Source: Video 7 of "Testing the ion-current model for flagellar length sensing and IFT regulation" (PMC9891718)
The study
The authors measure and manipulate calcium in flagella of the biflagellate green alga Chlamydomonas reinhardtii and quantify intraflagellar transport (IFT), the movement of protein trains along the flagellum, to test a model in which calcium entry reports flagellar length and controls IFT entry.

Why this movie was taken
It is the calcium-chelation condition in a set of four (control, ppr2 calcium-channel mutant, 1 mM EGTA, 1 mM CaCl2). A living fla3 mutant cell expressing KAP-GFP is filmed in medium with 1 mM EGTA, which lowers free calcium to about 150 nM. KAP is a subunit of heterotrimeric kinesin-2, the motor that carries IFT trains towards the flagellar tip; the GFP signal (grey) shows where it is. Cells were imaged while regrowing flagella after pH shock, held on a poly-lysine-coated coverslip under agarose, by TIRF microscopy. Single panel, no labels; taken at 20 frames per second and played in real time. The file may contain duplicated frames. Scale bar 5 µm.

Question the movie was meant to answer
How does KAP-GFP enter and move along flagella when external calcium is chelated?

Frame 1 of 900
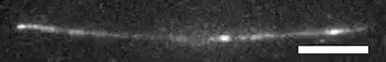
A Chlamydomonas cell is carrying kinesin-2 along its two flagella, which lie in opposite directions against the coverslip. Their bases meet at the faint hazy gap in the middle, where the cell body sits mostly above the thin TIRF layer. Each flagellum is built on microtubule doublets and makes no protein of its own, so tubulin and other parts must come from the cell body. IFT trains assemble near the basal body, enter, and are pulled to the tip by kinesin-2; dynein returns them. Other work in Chlamydomonas indicates that kinesin-2 itself comes back largely by diffusion, so KAP-GFP should report mainly outward traffic plus a diffuse returning pool.

The ion-current model proposes that a longer flagellum admits more calcium, which restrains IFT entry. EGTA removes most external calcium, so the model predicts that more motor should enter.

Both flagella are already about 11–12 µm long by the scale bar, so regrowth is probably well advanced. KAP is unevenly loaded: a bright cluster sits near the base of one flagellum, probably a large train that has just entered, with another in its distal part, while the opposite flagellum is brightest at its tip. Dimmer patches lie between. Direction and entry rate cannot be read from one frame.

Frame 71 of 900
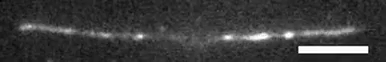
Kinesin-2 is entering both flagella in quick succession and moving outward, so anterograde IFT runs actively in EGTA. The basal cluster noted earlier was indeed a train: it travels about 4.5 µm toward the tip in 2.3 s, slowing briefly partway. Motor behind it waits for about half a second just inside the base before following. By the end, two followers run so close that they form one elongated patch, and another train lies near the base. The opposite flagellum takes in two dimmer trains.

The file repeats one image in three, so 900 frames span only 30 s of real time. On that basis the trains run at about 2–2.5 µm/s, which matches IFT in normal medium (PMC5662288). The brighter trains in one flagellum suggest unequal injection, though a different depth in the TIRF field could contribute.

The distal cluster in that flagellum spreads and lingers rather than moving on as a train, so it may be motor released near the tip. No discrete inward-moving clusters stand out, which fits diffusive return. Whether EGTA increased entry requires the control.

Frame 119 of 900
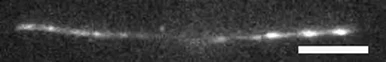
Kinesin-2 carries three large trains in convoy along the brighter flagellum, while the base pauses before releasing the next one. The trains advance about 3.2–3.7 µm in 1.6 s at similar speeds (roughly 2–2.3 µm/s) and stay about 2–2.6 µm apart, so their spacing largely preserves the timing of entry at the base. The two close-running followers stay together as one compact cluster. The leader ends more than 1 µm short of the tip, so unloading has not yet been seen.

Behind the convoy the proximal flagellum empties of bright motor until a dimmer train enters, after a gap of nearly 2 s, about twice the one before. Injection is therefore irregular even in low calcium, perhaps because trains gather at the base before release.

The opposite flagellum also keeps importing motor: its leader advances about 4 µm at 2.6 µm/s. The second train stops for about 0.3 s some 3 µm inside the flagellum, then runs on at its former speed, so a train can pause and restart by itself. Dimmer trains follow, and the tip retains KAP throughout.

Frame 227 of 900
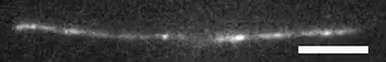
Kinesin-2 completes its outward run, and the motor is released near the tip. All three convoy trains in the brighter flagellum reach the distal end one after another, and each loses its compact KAP signal in well under a second. No lasting cap builds up there, so the freed motor probably spreads back along the shaft, although leaving the shallow TIRF field could also dim it. The opposite tip receives several trains in turn and stays bright; in other work KAP rests at the tip for about 2 s before diffusing away (PMC5662288).

The base of the brighter flagellum keeps admitting mostly smaller trains, then releases a much brighter one late in the interval, which has already advanced about 1.4 µm. Train size therefore varies as well as timing; more motor may gather before a large release, but the base pool is not resolved.

In the opposite flagellum, a train crosses most of the shaft at about 2.4 µm/s. Behind it a new one runs about 1 µm in, slows, and then barely moves for the last second. This is a pause of one train, because its track can be followed continuously from the base to the stopping place.

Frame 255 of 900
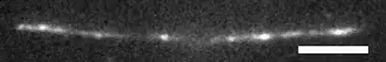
Kinesin-2 keeps entering both flagella in EGTA, but not every KAP cluster moves steadily. The large train in the brighter flagellum advances about 1.8 µm, quickly at first; it then nearly stalls for about a third of a second before resuming at over 2 µm/s. Trailing signal closes up with it just before the stall, so trains may be catching up and merging, although shape changes near the resolution limit could mimic slowing. A smaller train enters about 2.4 µm behind and follows outward.

Farther along, distal KAP brightens and creeps only about 0.9 µm, still short of the tip. Following motor is probably joining a slow cluster there, so not every train runs freely to the end.

In the opposite flagellum, distal transport continues at about 2.4 µm/s while the proximal cluster stays put. A second cluster appears behind it, remains separate for about two thirds of a second, then reaches it, and the combined signal brightens. The first cluster is thus held in place while a newcomer arrives, which strengthens the case for a local pause rather than continual replacement. Its cause, and any link to low calcium, remain unresolved.

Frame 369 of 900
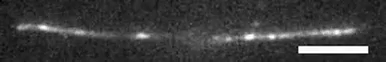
Kinesin-2 held near the base of the dimmer flagellum is set moving again. The proximal KAP cluster stays put for most of the interval while two trains arrive from the base, reach it, and emerge beyond it almost at once at about 2.4 µm/s, so the track is not blocked and trains can pass. A third then stops just behind the cluster and waits beside it for about 0.8 s. The two leave together, moving about 1.6 µm tipward in 0.6 s and leaving the site nearly empty. This strongly supports a true pause, of about 5 s in all, ended by release, perhaps because the incoming train picked up the stalled motor. One of the trains that passed then halts midway along the shaft.

In the brighter flagellum, the large train runs about 2 µm, dims abruptly, and continues as a fainter train that joins the distal patch. It may have shed motor or moved deeper in the TIRF field. The base briefly releases little; motor then gathers just inside it for over half a second and leaves as one very bright train, with smaller ones about 1.6 µm ahead and behind. Entry in EGTA thus remains bursty, but no single cell shows whether it is increased.

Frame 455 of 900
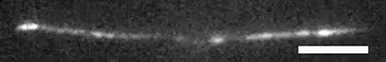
Kinesin-2 released from the pause now runs almost the whole dimmer flagellum in one go. Its KAP cluster travels nearly 8 µm in 2.9 s (about 2.7 µm/s), with no renewed stall, and the tip brightens as it arrives. The train that had halted midway restarts after about a second and reaches the tip just ahead of it. Another train enters behind and crosses the former pause site at about 2.4 µm/s. Neither stall was therefore a fixed block in the track; each probably arose from that train's motors or a temporary attachment.

In the brighter flagellum, the very bright train slows and nearly stops for about 0.4 s, and a follower closes up until their signals fuse. Two patches then reappear and move outward, the leading one at about 2.4 µm/s, so this looks more like crowding than a permanent merger, though their identities could have been exchanged. Earlier distal motor again disperses without forming a lasting cap.

That flagellum's base releases little bright motor for about 2 s, before a bright cluster appears there at the end. Entry in EGTA remains bursty.

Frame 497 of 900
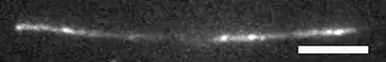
Kinesin-2 at the base of the brighter flagellum proves to be a closely packed volley. The cluster moves outward and stretches, then resolves into two trains about 1 µm apart, with the rear one brighter. A third enters within about half a second, about 2 µm behind the second. What looked like one large injection was therefore at least two trains released nearly together, which suggests some earlier bright clusters were also composite. The second train runs at about 2.2 µm/s, slightly closing on its leader.

Farther out, a follower catches the distal KAP patch, which then creeps and broadens: again motor bunches before the tip.

In the dimmer flagellum, the main train slows to about 1 µm/s midway along the shaft, at about the place where an earlier train halted. Its follower catches it there, and the two move on as one brighter cluster at normal speed. The KAP delivered to the tip condenses, then fades within about a second and a half while signal along the adjoining shaft remains, probably motor unloading and diffusing away. That tip store thus turns over quickly rather than simply persisting.

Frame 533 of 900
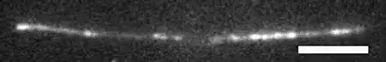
Kinesin-2 enters both flagella in another burst, while trains already inside move outward at uneven speeds. In the brighter flagellum, the volley's brightest train runs about 2.8 µm at 2.4 µm/s while its dim leader fades. The third train slows for about 0.3 s and stretches, and a fainter part runs ahead of it. It was probably itself composite, or lost some motor on the way, so the resulting string of KAP clusters is not simply a row of new injections. Behind it, one train enters and another appears at the base.

In the dimmer flagellum, the merged main train runs on at over 2 µm/s and joins the tip store, refilling it with KAP. A follower runs about 3 µm, and two new trains enter roughly 1.4 µm apart. Entry at the two bases is close in time, but one coincidence does not show coordination.

The distal KAP patch in the brighter flagellum, held about 2 µm from the tip, now gives up part of its motor: a bright cluster leaves it and runs out almost to the end at nearly 3 µm/s. A smaller patch stays behind. Motor that bunches there can therefore still be transported onward.

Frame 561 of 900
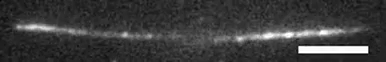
The burst of entry gives way to a lull at both bases, while the kinesin-2 already inside runs outward fairly freely. In the brighter flagellum, the volley's lead train and the trains behind it each advance about 2.3–2.4 µm in 0.9 s (about 2.5 µm/s), so the earlier slowing within the string was temporary. One KAP cluster between them loses its distinct outline, probably by merging or shedding motor. The train last seen at the base enters more slowly, with only dim signal behind it.

Farther out, the remnant of the distal KAP patch disperses within about a third of a second; the lead train then brightens the same region and slows slightly, still nearly 3 µm from the tip. That patch is therefore a site repeatedly resupplied and emptied, not one permanently stuck train.

In the dimmer flagellum, the two new trains run outward about 2–2.5 µm. The compact tip store stretches back over some 2.5 µm of shaft, consistent with unloaded motor diffusing baseward, and the follower approaching it becomes faint.

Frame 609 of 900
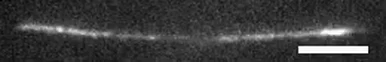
Kinesin-2 from the volley now piles up short of the brighter flagellum's tip. The lead train runs about 2.2 µm (roughly 2 µm/s), past the earlier patch site, and then loses its outline near the end. The trains behind it converge instead into a very bright KAP cluster centred about 2 µm from the tip. It barely advances over the last half second, so motor is probably bunching there before unloading. Because the leader got past this region, it is not a fixed block. The rearmost bright train covers about 3.7 µm in 1.3 s, then becomes indistinct, leaving the middle shaft dim.

The lull at both bases ends modestly. In this flagellum, dim KAP gathers at the base, creeps about 0.7 µm inward and comes to rest there. In the dimmer one, a new train hesitates at the base for about 0.3 s, then moves out at about 2.5 µm/s, so the start of entry can be slower than the run itself. The two trains ahead of it travel 4–4.6 µm without a lasting stall, while the tip store dims and stays diffuse, consistent with continued loss of motor.

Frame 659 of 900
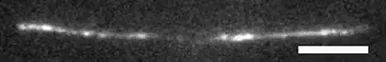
Kinesin-2 now enters both flagella in a fresh burst, just as the distal pile-up breaks apart. In the brighter flagellum, part of the crowded KAP cluster breaks out and runs about 1.4 µm to the tip at roughly 2 µm/s; the rest stretches and dims over about a second. Some motor is therefore carried on, while the remainder is probably unloading and diffusing back along the shaft.

Near that flagellum's base, the dim KAP cluster stays where it stopped, about 1 µm inside, for most of a second. A much brighter cluster then comes from the base, runs into it, and continues outward at about 2.3 µm/s with no separate cluster left behind. This again looks like a held train released, or swept up, by a new arrival, as seen earlier in the other flagellum. The bright cluster lengthens as it goes, suggesting another packed volley, and a further train follows.

In the dimmer flagellum, the train that hesitated resolves into two about 1 µm apart, both running at nearly 2.8 µm/s. The next entrant again starts slowly before speeding up, and arriving motor rebrightens the tip region. The two bases again release motor within a fraction of a second of each other, but a few coincidences do not show coordination.

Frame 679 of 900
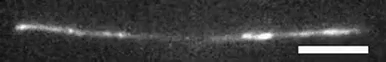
Kinesin-2 admitted in the last burst now travels outward, and neither base sends a comparable train behind it. In the brighter flagellum, the large KAP cluster advances about 1.4 µm in 0.7 s (about 2.1 µm/s), while the train behind covers about 1.6 µm and closes slightly. Contrary to the earlier hint that it was spreading into a packed volley, the large cluster becomes more compact and does not split. It is probably one big train or several that remain tightly grouped.

Farther out, residual KAP from the pile-up gathers into a broad patch short of the tip, perhaps resupplied from the shaft, so that region is still only partly cleared.

In the dimmer flagellum, a distal train reaches the tip at nearly 3 µm/s and slows as it merges with the tip store. The slow-starting entrant, by now about 3 µm inside, pauses for about a quarter of a second, then runs on at over 2.5 µm/s, with a dimmer cluster resolving about 1 µm ahead. The delay here arises on the shaft, close to where an earlier train hesitated, so short pauses are not confined to entry.

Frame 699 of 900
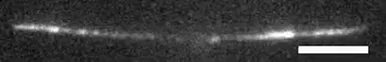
Kinesin-2 in the brighter flagellum now crowds before reaching the distal region. The large KAP cluster advances about 1.6 µm in 0.7 s (about 2.4 µm/s), while the train behind it closes from roughly 1.3 to 0.9 µm. Their signals nearly join into one streak, so either a true merger or simple crowding is possible. Ahead of them, the residual distal patch dims and loses its outline, again consistent with motor unloading or diffusing away. After about half a second with only faint entry, a distinct KAP cluster appears at this base just before the end, ending the lull.

In the dimmer flagellum, the slow-starting entrant and its partner now run at about 2.7–2.8 µm/s, keeping about 1 µm apart, so the slow start did not limit the later run. A train farther out stays put for about a quarter of a second, close to where earlier trains slowed midway along the shaft, then moves off at a similar speed. The tip store dims and spreads along the adjoining shaft, while only dim motor follows from the base.

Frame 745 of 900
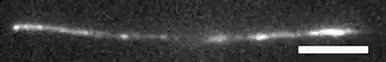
Kinesin-2 trains that had crowded together in the brighter flagellum separate again, so their near-fusion was not a lasting merger. The leading KAP cluster pulls ahead at about 3 µm/s, while the one behind runs at about 2.4 µm/s and their gap widens to roughly 1.4 µm. The leader then slows about 2.5 µm short of the tip, and the follower joins it in a broad patch that barely advances. Motor thus bunches in the same distal zone as in the earlier pile-up, perhaps because trains slow there before unloading.

In the dimmer flagellum, the foremost train reaches the very tip at about 2.7 µm/s and condenses into a compact store, with others close behind.

Entry resumes at both bases. The brighter flagellum's new train covers 3.3 µm at about 2.2 µm/s, and the dimmer one's covers nearly 4 µm at about 3 µm/s without hesitating, so a slow start is not obligatory. Another train then enters each flagellum within about 0.3 s, though such coincidences could arise by chance.

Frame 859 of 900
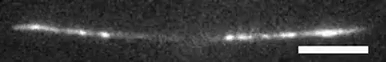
Kinesin-2 now stalls near the base of the brighter flagellum while other trains run past. After two trains enter and move out freely, a third runs about 1 µm in and stops, and its KAP cluster then holds its place for the last 2.6 s. It rests in about the same region where a dim cluster waited before the last large volley. Two later trains come from the base, reach it, and emerge beyond it within a fraction of a second; the first runs on at about 2.4 µm/s. The cluster stays about as bright as before, so trains pass it, although some motor could be exchanged. As in the dimmer flagellum earlier, this is probably a held train on an open track. A similar stall in both flagella argues against a defect peculiar to one; its relation to low calcium cannot be judged here.

Distally, some bunched KAP runs out to the tip, and the rest spreads and re-forms about 2.5 µm short of it as trains arrive.

In the dimmer flagellum, successive trains run at roughly 2–3 µm/s. One pauses for about a third of a second midway, and another hesitates as briefly at the base. The compact tip store disperses despite these arrivals, consistent with motor unloading and diffusing away. Little bright motor follows at the end.

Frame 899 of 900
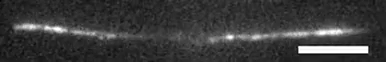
Kinesin-2 is still held near the base of the brighter flagellum as the movie ends, so this stall has now lasted almost 4 s. The KAP cluster does not advance but becomes smaller and dimmer. The train that last passed it runs about 3.5 µm farther at nearly 3 µm/s, so the stall does not slow traffic beyond it. The held cluster may be losing motor, though bleaching could contribute. Faint fresh KAP appears behind it at the end, but whether that would release it, as in the dimmer flagellum, is not seen.

Distally, bunched motor shifts about 1 µm tipward, spreads, then re-forms about 2.5 µm short of the tip as another train arrives.

In the dimmer flagellum, a slowed train waits about half a second midway and is caught by its follower; they continue as one patch. A train ahead refills the tip, and a dimmer one follows.

Kinesin-2 thus keeps entering in bursts under EGTA, but whether entry is increased requires the control and many cells.

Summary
Kinesin-2 carries IFT trains from the basal body to the flagellar tip, delivering material the flagellum cannot make itself. The file repeats one image in three, so it covers 30 s of real time. Throughout, both flagella kept importing KAP-GFP in EGTA. Trains usually ran at 2–3 µm/s (most often about 2.2), close to the speed reported in normal medium (PMC5662288). Entry was bursty: a three-train convoy crossed the brighter flagellum by about 7 s, and later volleys entered at about 15–18 and 21–22 s, separated by lulls.

Some trains crowded, slowed or separated again. One KAP cluster stalled near the dimmer flagellum's base for about 5 s, then ran outward from about 12 s. Another stalled in the brighter flagellum from about 26 s to the end, where a dim cluster had briefly waited earlier. Motor bunched about 2–3 µm short of the brighter flagellum's tip, although some ran on to the end; the dimmer flagellum's tip store repeatedly filled and dispersed. No brisk inward trains stood out, consistent with the diffusive return known from other work (PMC5662288). No growth was resolved, as expected in so short a time.

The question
The movie answers this partly. It clearly shows that KAP-GFP still enters and moves tipward in EGTA at normal speed. Entry is irregular in timing and train size: a large train has just entered at frame 1, closely spaced trains fill the brighter flagellum at frame 533, and the base is nearly empty behind a large cluster at frame 679. About 25–30 trains could be resolved entering the brighter flagellum and about 20 the dimmer one, roughly 0.6–1 per second each. Outward runs are clear in frames 1–119 and 369–455; pauses appear around frames 195–350 and 781–899. The study's control cell also shows volleys, lulls and long stalls, so none of these is special to EGTA. The ion-current model predicts more entry when calcium falls, but one cell without a before-treatment record cannot test that. It needs injection rates and train intensities from many length-matched cells across the four conditions.

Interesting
1. KAP clusters stall near the base while other trains pass them, in both flagella. Elsewhere, trains pause when their membrane cargo sticks to the glass; this needs calcium, and with calcium depleted, immotile trains instead gathered near the cell body (PMC3679542). The stalls here fit that second pattern in position, but the control cell's stalls mean low calcium need not be the cause. I am confident of the pauses, not their cause. Imaging KAP with an IFT-B protein, and comparing calcium levels and adhesion conditions, would help.

2. Motor repeatedly bunches short of the brighter flagellum's tip, whereas the other flagellum loads its tip. This could mark a slow unloading zone, but some clusters leave it at full speed, and the end may lift out of the TIRF field. The pattern is clear; its meaning is uncertain. A membrane or axoneme marker and three-dimensional imaging would separate these explanations.

3. Two of the clearest releases followed arrival of a new train at a waiting one (around frames 350 and 640), yet other arrivals simply passed. Whether extra motors free a held train could be tested by tracking single trains in two labels. Entry at the two bases sometimes coincided (around frames 533, 625 and 735), but over the whole movie it was no more correlated than shuffled entry times, so a common release signal is not supported in this cell.

